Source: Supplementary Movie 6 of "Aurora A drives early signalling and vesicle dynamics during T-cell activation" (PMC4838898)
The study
The authors remove or inhibit Aurora A in human and mouse T cells and examine the cytoskeleton, vesicle traffic and signalling when the T-cell receptor is stimulated.

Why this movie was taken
It is the Aurora A-deficient half of a pair with a control cell. A mouse CD4+ T cell from an Aurka(lox/lox); RERT(ert/ert) animal, treated with tamoxifen to delete Aurora A, expresses EB3-GFP, which marks growing microtubule plus ends. It sits on glass coated with anti-CD3/CD28 antibodies, which stimulate the cell and form a synapse-like contact. TIRF imaging shows only about the lowest 150 nm. Main view: Imaris rendering, with detected EB3-GFP fluorescence as green objects and computed trajectories as lines; the colour bar gives time, violet early to red late. Whole tracks are drawn from the first frame. Inset, top right: EB3-GFP fluorescence. Images every 300 ms; clock 0:00 to 1:59 min; scale bar 2 µm. Genotype is not printed in the frames, and the caption does not say whether inhibitor or vehicle was in the medium.

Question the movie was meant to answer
How many microtubule tips grow at the contact surface, along what paths, and how fast, in a T cell lacking Aurora A?

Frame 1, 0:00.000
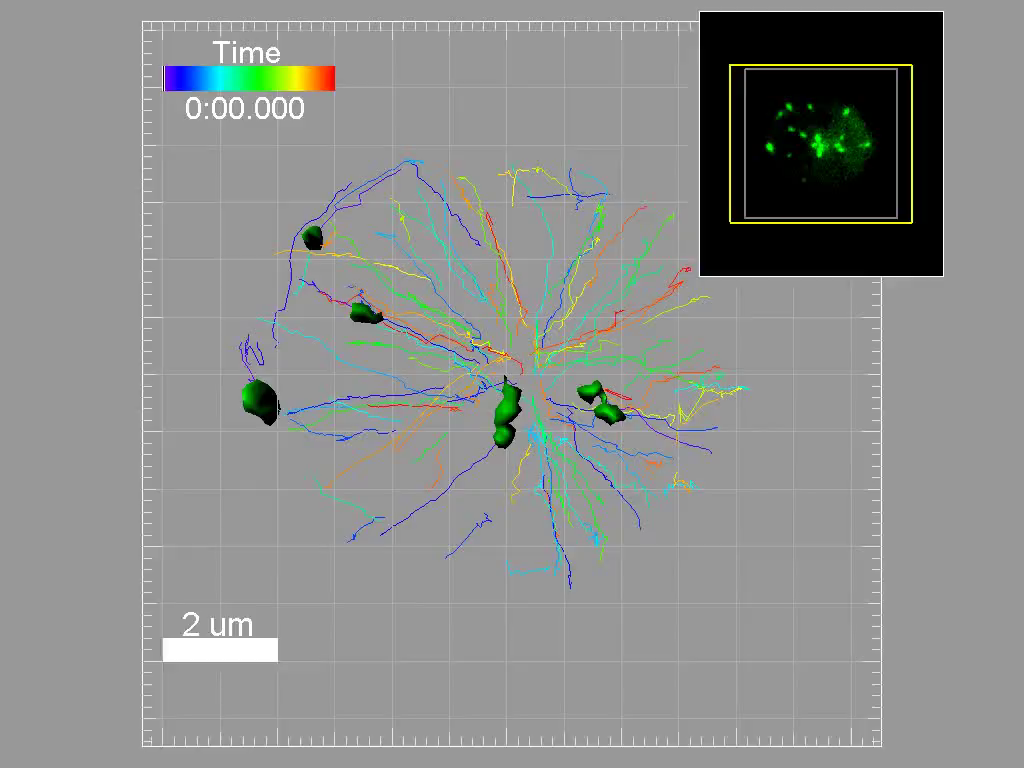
This CD4+ T cell is pressed against anti-CD3/CD28-coated glass, which engages its receptors and makes it build a synapse-like contact. In T cells generally, such stimulation draws the centrosome toward the contact, and microtubules growing from it provide tracks along which dynein and kinesins move vesicles and receptor clusters. EB3 binds the freshly added tubulin at a growing plus end and is lost when growth stops, so each EB3-GFP spot reports a polymerising tip, not a whole microtubule. Aurora A is best known for centrosome maturation and spindle assembly in mitosis; here its deletion tests whether it also supports microtubule growth in a stimulated T cell.

At time zero the cell already has growing tips at the contact: the inset shows a cluster near the centre and scattered spots toward the edge, although only a few are rendered as objects. The tracks summarise the coming two minutes, not present growth. They radiate from a small central region across an array about 8–9 µm wide, so the centrosome probably already lies close above the contact. Along one margin several paths curve, as if tips were following the cell edge. A radial array therefore forms without Aurora A; whether growth is sparser or slower requires measured tracks and the control cell.

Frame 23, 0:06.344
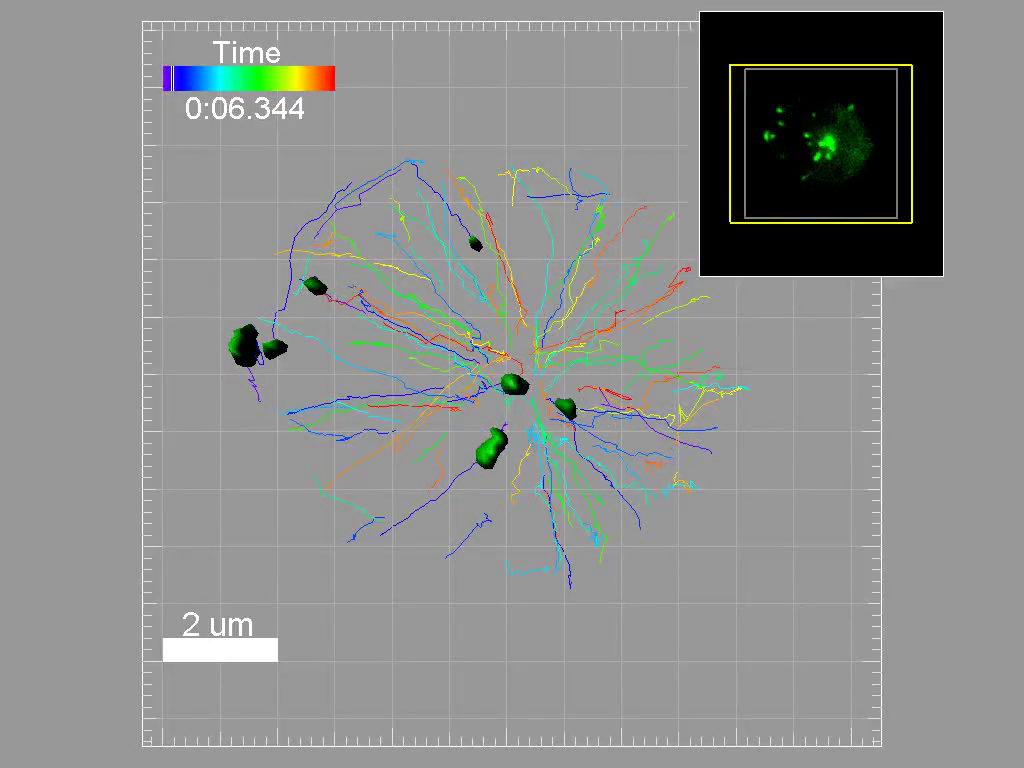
Microtubules at the contact are polymerising outward and turning over within seconds. One tip grows about 2 µm from beside the centre to the periphery in roughly 5 s (near 0.4 µm/s), then loses its EB3 spot. Another covers about 1.7 µm along the cell margin at a similar rate before it too disappears, supporting the idea that some microtubules bend along the cortex. A third, on a radial path, advances only about 1 µm in the whole interval, so speed varies within this one cell. Each loss probably marks a pause or the switch to shrinkage, although a tip lifting out of the TIRF layer would look the same.

Meanwhile a tip leaves the centre and new EB3 spots appear beside it, probably fresh growth from the centrosomal region or tips dipping into view. Another appears partway out, consistent with rescue of an existing microtubule. Without Aurora A, this cell can still start and sustain plus-end growth; whether it does so less often remains open.

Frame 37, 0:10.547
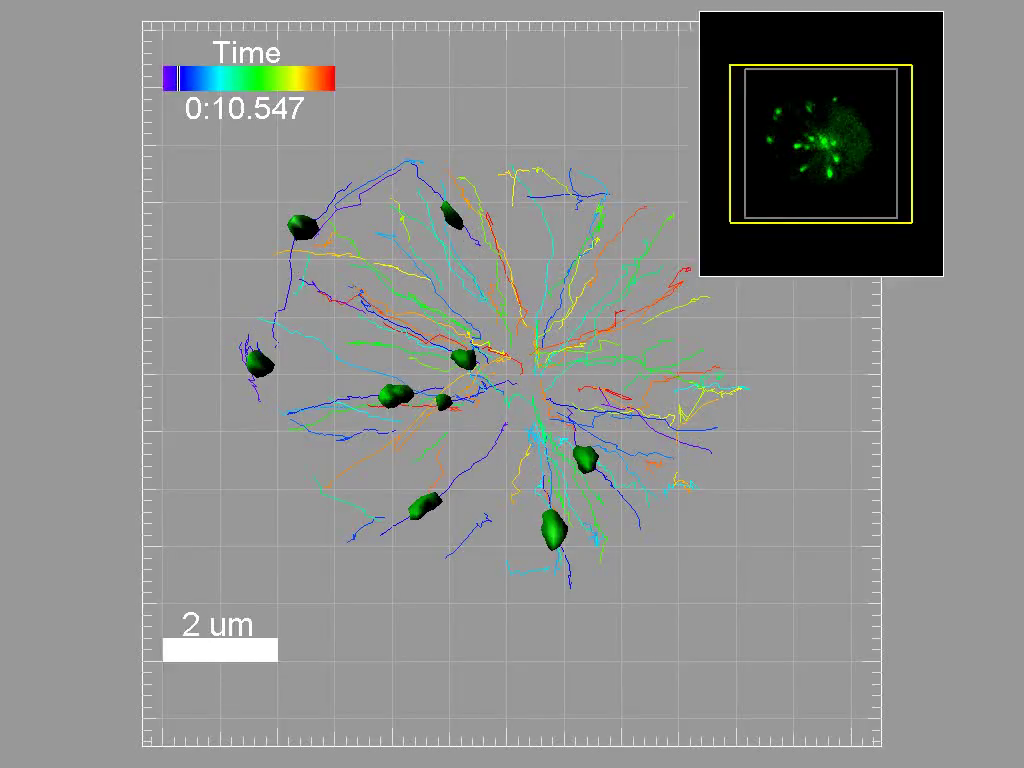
The centrosomal region is sending out a burst of new growth: three EB3-marked tips now fan out along neighbouring paths on one side of the centre, where one object stood before, and the fluorescence inset also shows spots radiating outward. The leading tip runs at roughly 0.4–0.5 µm/s. The microtubules probably share an origin just above the contact, although already growing ones may simply be descending into the TIRF layer.

Older tips keep elongating at different rates. One radial tip adds about 1.5 µm in 4 s (0.37 µm/s), while others manage 0.15–0.25 µm/s. Another enters the rendering about 1.7 µm from the centre and heads outward at about 0.4 µm/s; the inset already shows its EB3 at the edge of the bright central cluster about 2 s earlier, so it had grown out from there and was not rescued where it was first rendered. Along the margin, a tip travels about 2 µm and meets a second spot partway; only one object continues, so its identity is less certain. The outermost spot barely advances and may be stalled.

Without Aurora A, this cell can still grow microtubules fast in spells; any defect in frequency or average speed needs the control.

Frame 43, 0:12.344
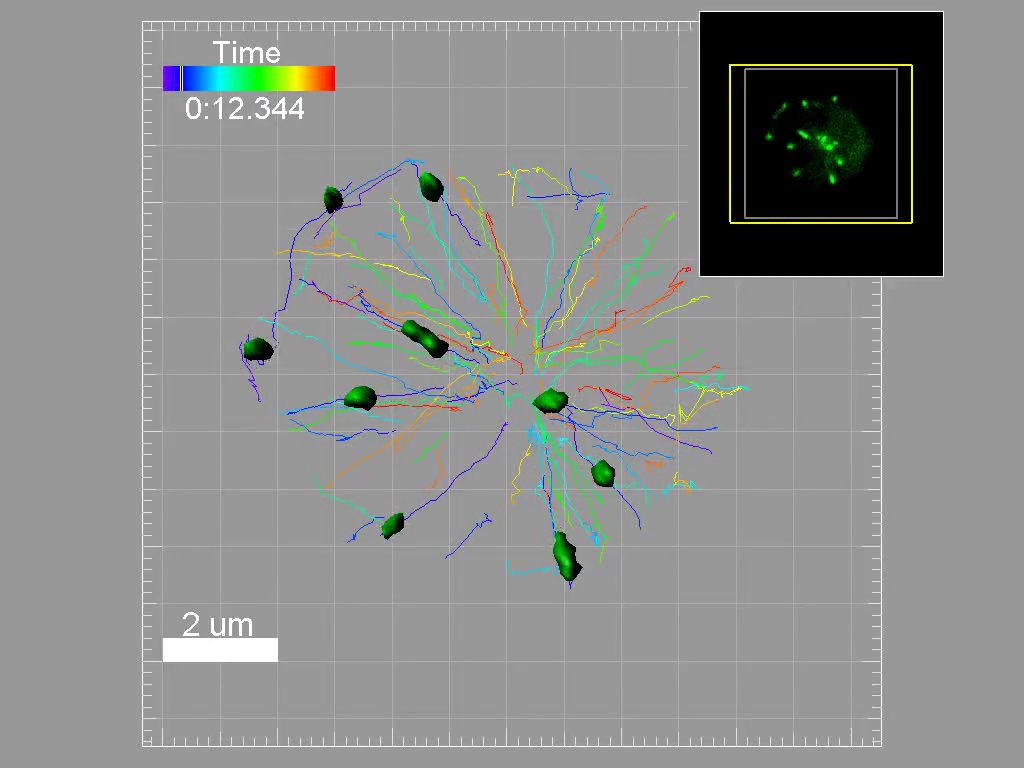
The array is mostly elongating now, with little turnover: six of the tips already visible move outward or along the edge at about 0.25–0.45 µm/s. The marginal tip extends another 0.7 µm around the cell edge, which further supports microtubules bending along the cortex. A radial tip, growing at about 0.35 µm/s, is approaching the same stretch of edge. The outermost spot again barely moves.

From the recent burst, one path now carries a double EB3 signal that advances as a dumbbell, probably two microtubule tips growing in close file along a shared route. A neighbouring small spot disappeared almost at once, so that growth either failed early or fell below detection. On the opposite side of the centre a new EB3 spot appears and persists for over a second but scarcely advances. It may be a microtubule beginning to grow or EB3 signal within the crowded centrosomal region. Steady elongation therefore persists here without Aurora A.

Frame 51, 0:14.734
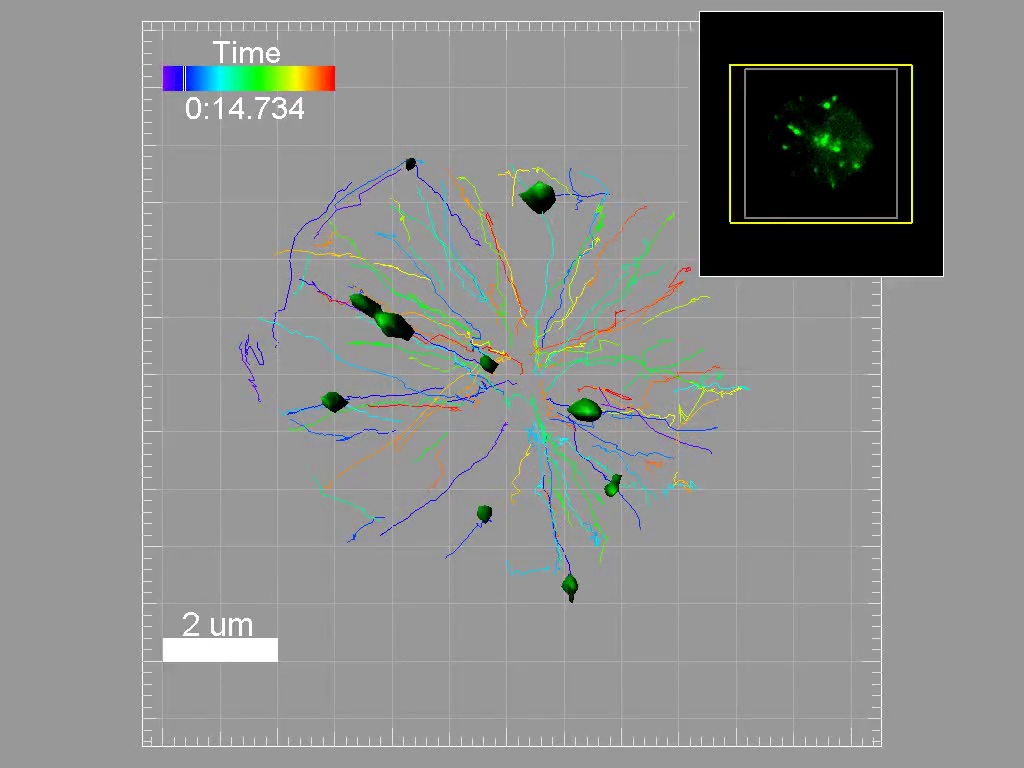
The array has shifted from steady elongation to turnover at its edge. Within about 2 s, three peripheral microtubules lose their EB3: the nearly stationary outermost one, the one following the margin, and a radial one that dims as it nears its limit. Two others shrink to faint spots at or near the periphery, including the radial tip that has just reached the edge. Probably growth pauses or ends in catastrophe as tips meet the cortex, although tips leaving the TIRF layer would also fade.

The paired EB3 signal separates into two spots that both advance, at roughly 0.4 and 0.35 µm/s, supporting two tips on a shared route. The uncertain spot beside the centre now moves outward at about 0.25 µm/s, favouring real growth over static centrosomal signal.

Replacements appear: one EB3 spot near the centre, perhaps new growth, and two farther out, consistent with rescue or entry into view. Without Aurora A, this cell still replaces lost growing tips.

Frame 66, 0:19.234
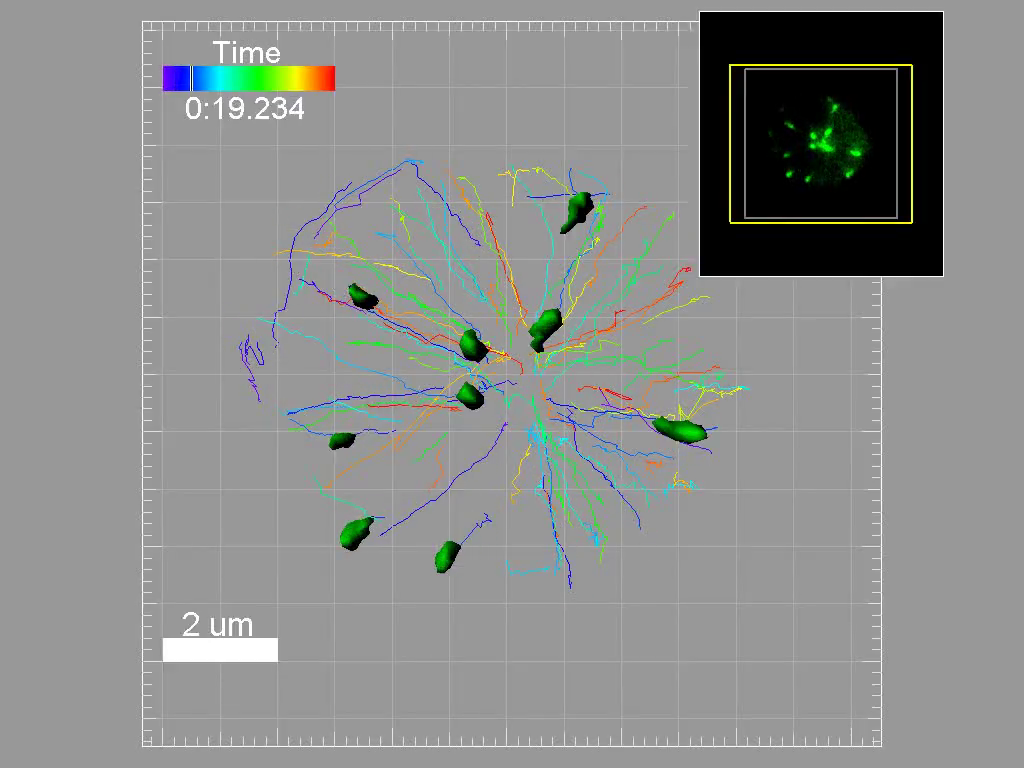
The array is replacing tips about as fast as it loses them, holding about nine to eleven detected throughout. The two faint peripheral spots vanish first, supporting loss of growth near the cortex. One tip runs about 1 µm sideways along the margin at roughly 0.7 µm/s, the fastest so far, then disappears. In the close-file pair the leader is lost and the follower stalls. Two other tips leave the rendering at the periphery. One, which barely advances for about a second first, is gone from the inset too, suggesting pausing before growth ends. The other reaches a second, unrendered EB3 spot at the edge, and bright EB3 stays there for at least a further second, so its growth need not have stopped.

Individual microtubules also change pace. One speeds from about 0.25 to 0.45 µm/s, and another almost idles for 3 s before advancing at about 0.5 µm/s, so a slow tip need not be failing.

Beside the centre, three spots are now present but creep outward, perhaps early growth crowded around the centrosome. Three more appear farther out, probably by rescue or entry into the TIRF layer; two advance at 0.25–0.35 µm/s. Without Aurora A, this cell sustains turnover; any deficit still needs the control.

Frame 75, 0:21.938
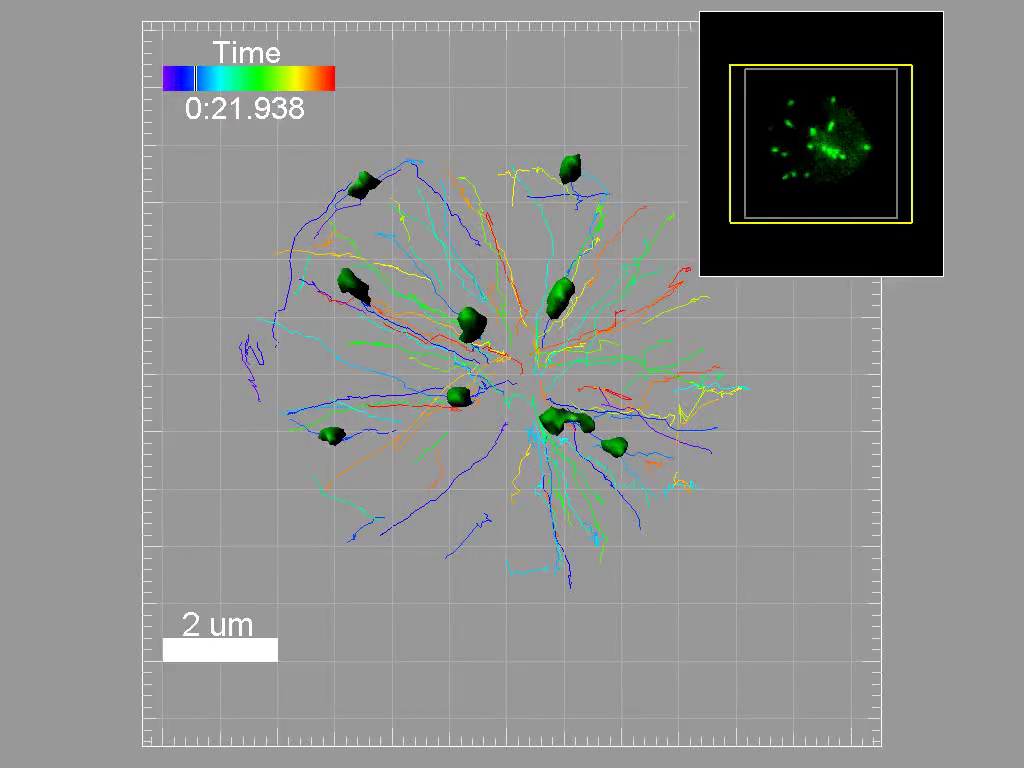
The centrosomal region is launching another set of microtubules, now toward the side where a mature tip has just run to the periphery. An EB3 signal appears beside the centre, resolves into one tip and moves outward at about 0.3 µm/s. An elongated signal then follows it, probably two or more tips close together. New growth therefore seems to come in spurts aimed at different sectors.

At the edge, a new tip follows the previously used marginal route at about 0.5 µm/s, so cortical guidance recurs. A radial tip approaching the edge weakens, then brightens again, a brief dip without loss of growth. The three tips that were crowded around the centre have diverged: one extends at about 0.2 µm/s, while the others creep.

Three rendered peripheral tips vanish, but the inset still shows EB3 near the cell edge where one was heading, and spots near the other two. Earlier losses counted from rendered objects may thus overstate how often growth ended.

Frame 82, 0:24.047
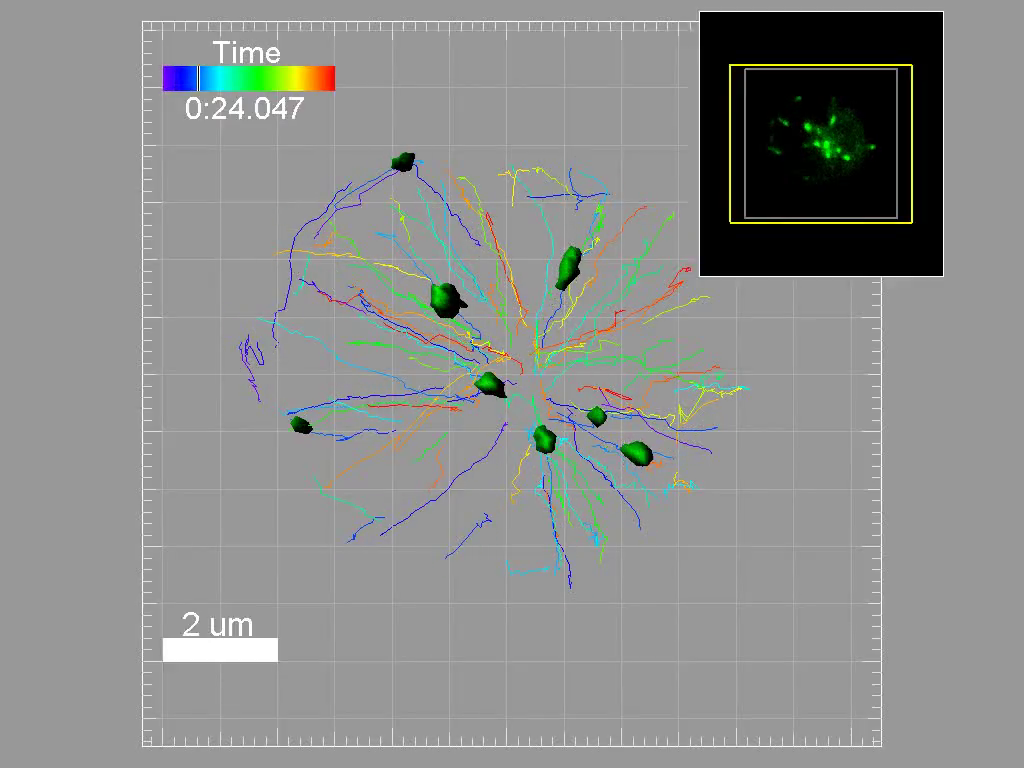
The centrosomal region now separates its crowded EB3 signal into distinct growing tips. The elongated signal beside the centre breaks into an irregular cluster, drops out of detection for about a second, then returns as two spots on diverging paths. This supports the earlier reading of several close microtubules, although the gap prevents matching each tip. Another spot appears on the opposite side of the centre and edges outward, perhaps new growth, while an older, slow tip just beyond it fades.

Farther out, elongation continues. The marginal tip follows the edge at about 0.4 µm/s, three radial tips advance at 0.25–0.3 µm/s, and the leading tip of the latest burst slows to about 0.2 µm/s.

Two more rendered peripheral tips disappear, but differently. One loses its EB3 in the inset too, consistent with growth ending or the tip leaving the TIRF layer. The other splits into two fragments before vanishing, yet EB3 persists slightly farther along its path, so growth there probably continues.

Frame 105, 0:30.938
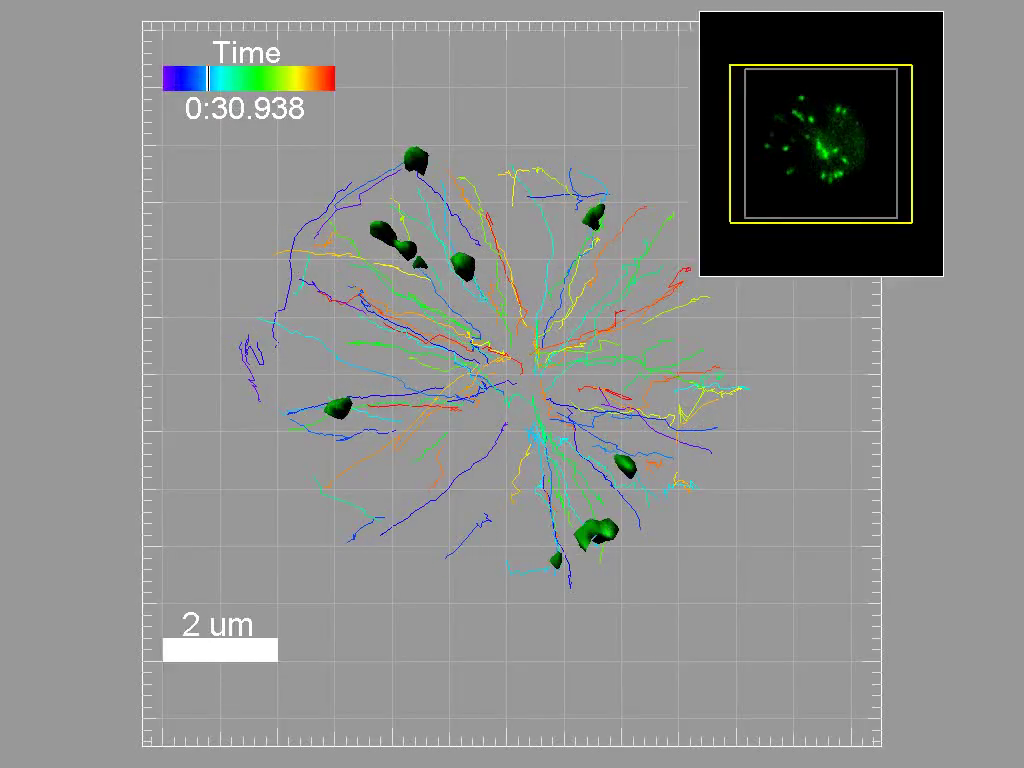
The array passes through a brief trough and then refills, in the fluorescence as well as the rendering. Two tips close to the centre, two on the opposite flank and two at the edge all leave the rendering by about 28.5 s, leaving five; EB3 spots in the inset fall too, from about nineteen to thirteen, then return to about twenty by 30.9 s. At least one of the edge tips still has bright EB3 in the inset, so not all of them stopped growing. The centre stays strongly bright where nothing is rendered, so the centrosomal region has not fallen silent.

One microtubule from the latest central spurt grows about 2 µm to the periphery, at 0.35 µm/s before slowing to about 0.2 µm/s and dimming near the edge. A two-lobed signal is rendered beside it, probably two neighbouring tips; EB3 had already been visible at that stretch of edge, on and off, for about 3 s. Another tip creeps at 0.17 µm/s, then becomes a chain of fragments, suggesting several microtubules on one route.

At the cortical bend where the marginal tip left the rendering about 5 s earlier, EB3 had not gone: it almost faded at 25 s, then held its place as a weak spot and brightened again by 29.4 s. The microtubule probably paused at the bend, or others grew into the same spot, so a fresh arrival is not needed to explain its return.

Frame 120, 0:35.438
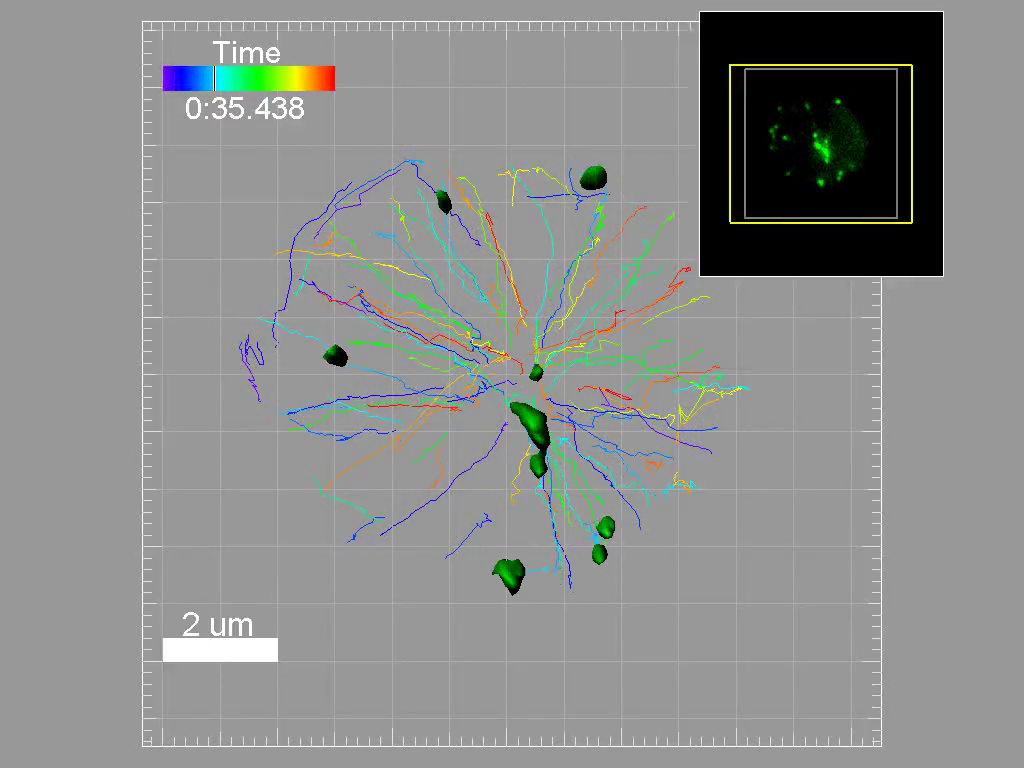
The centrosomal region dims and then rebuilds to become the most active site, while several peripheral microtubules stop growing or leave the rendering. Its EB3 fluorescence, bright at the start, falls by about a quarter to a minimum near 34 s and then rises again. The rendering follows this rise, building into an elongated cluster with a separate spot at each end. Several tips are probably growing out together, although their crowding makes them hard to count.

Toward the edge, one tip extends about 0.9 µm at 0.3 µm/s, then leaves the rendering at the periphery, and another is lost after growing at 0.23 µm/s. The marginal-bend spot and the fragmented chain fade too, but the inset still shows EB3 near the cell edge in that sector, so some growth probably persists there. One tip keeps a steady 0.26 µm/s; another slows to roughly 0.15 µm/s near the edge.

At the opposite margin, a radial tip disappears and about 0.8 µm to its side a strong EB3 spot is then rendered. This is not the same tip turning along the cortex: the second spot had stood there, unrendered, beside the first since about 30.6 s. Both fade by 34.8 s and only the second comes back, so one microtubule probably stopped while its neighbour resumed growth. The two-lobed signal separates, supporting two tips.

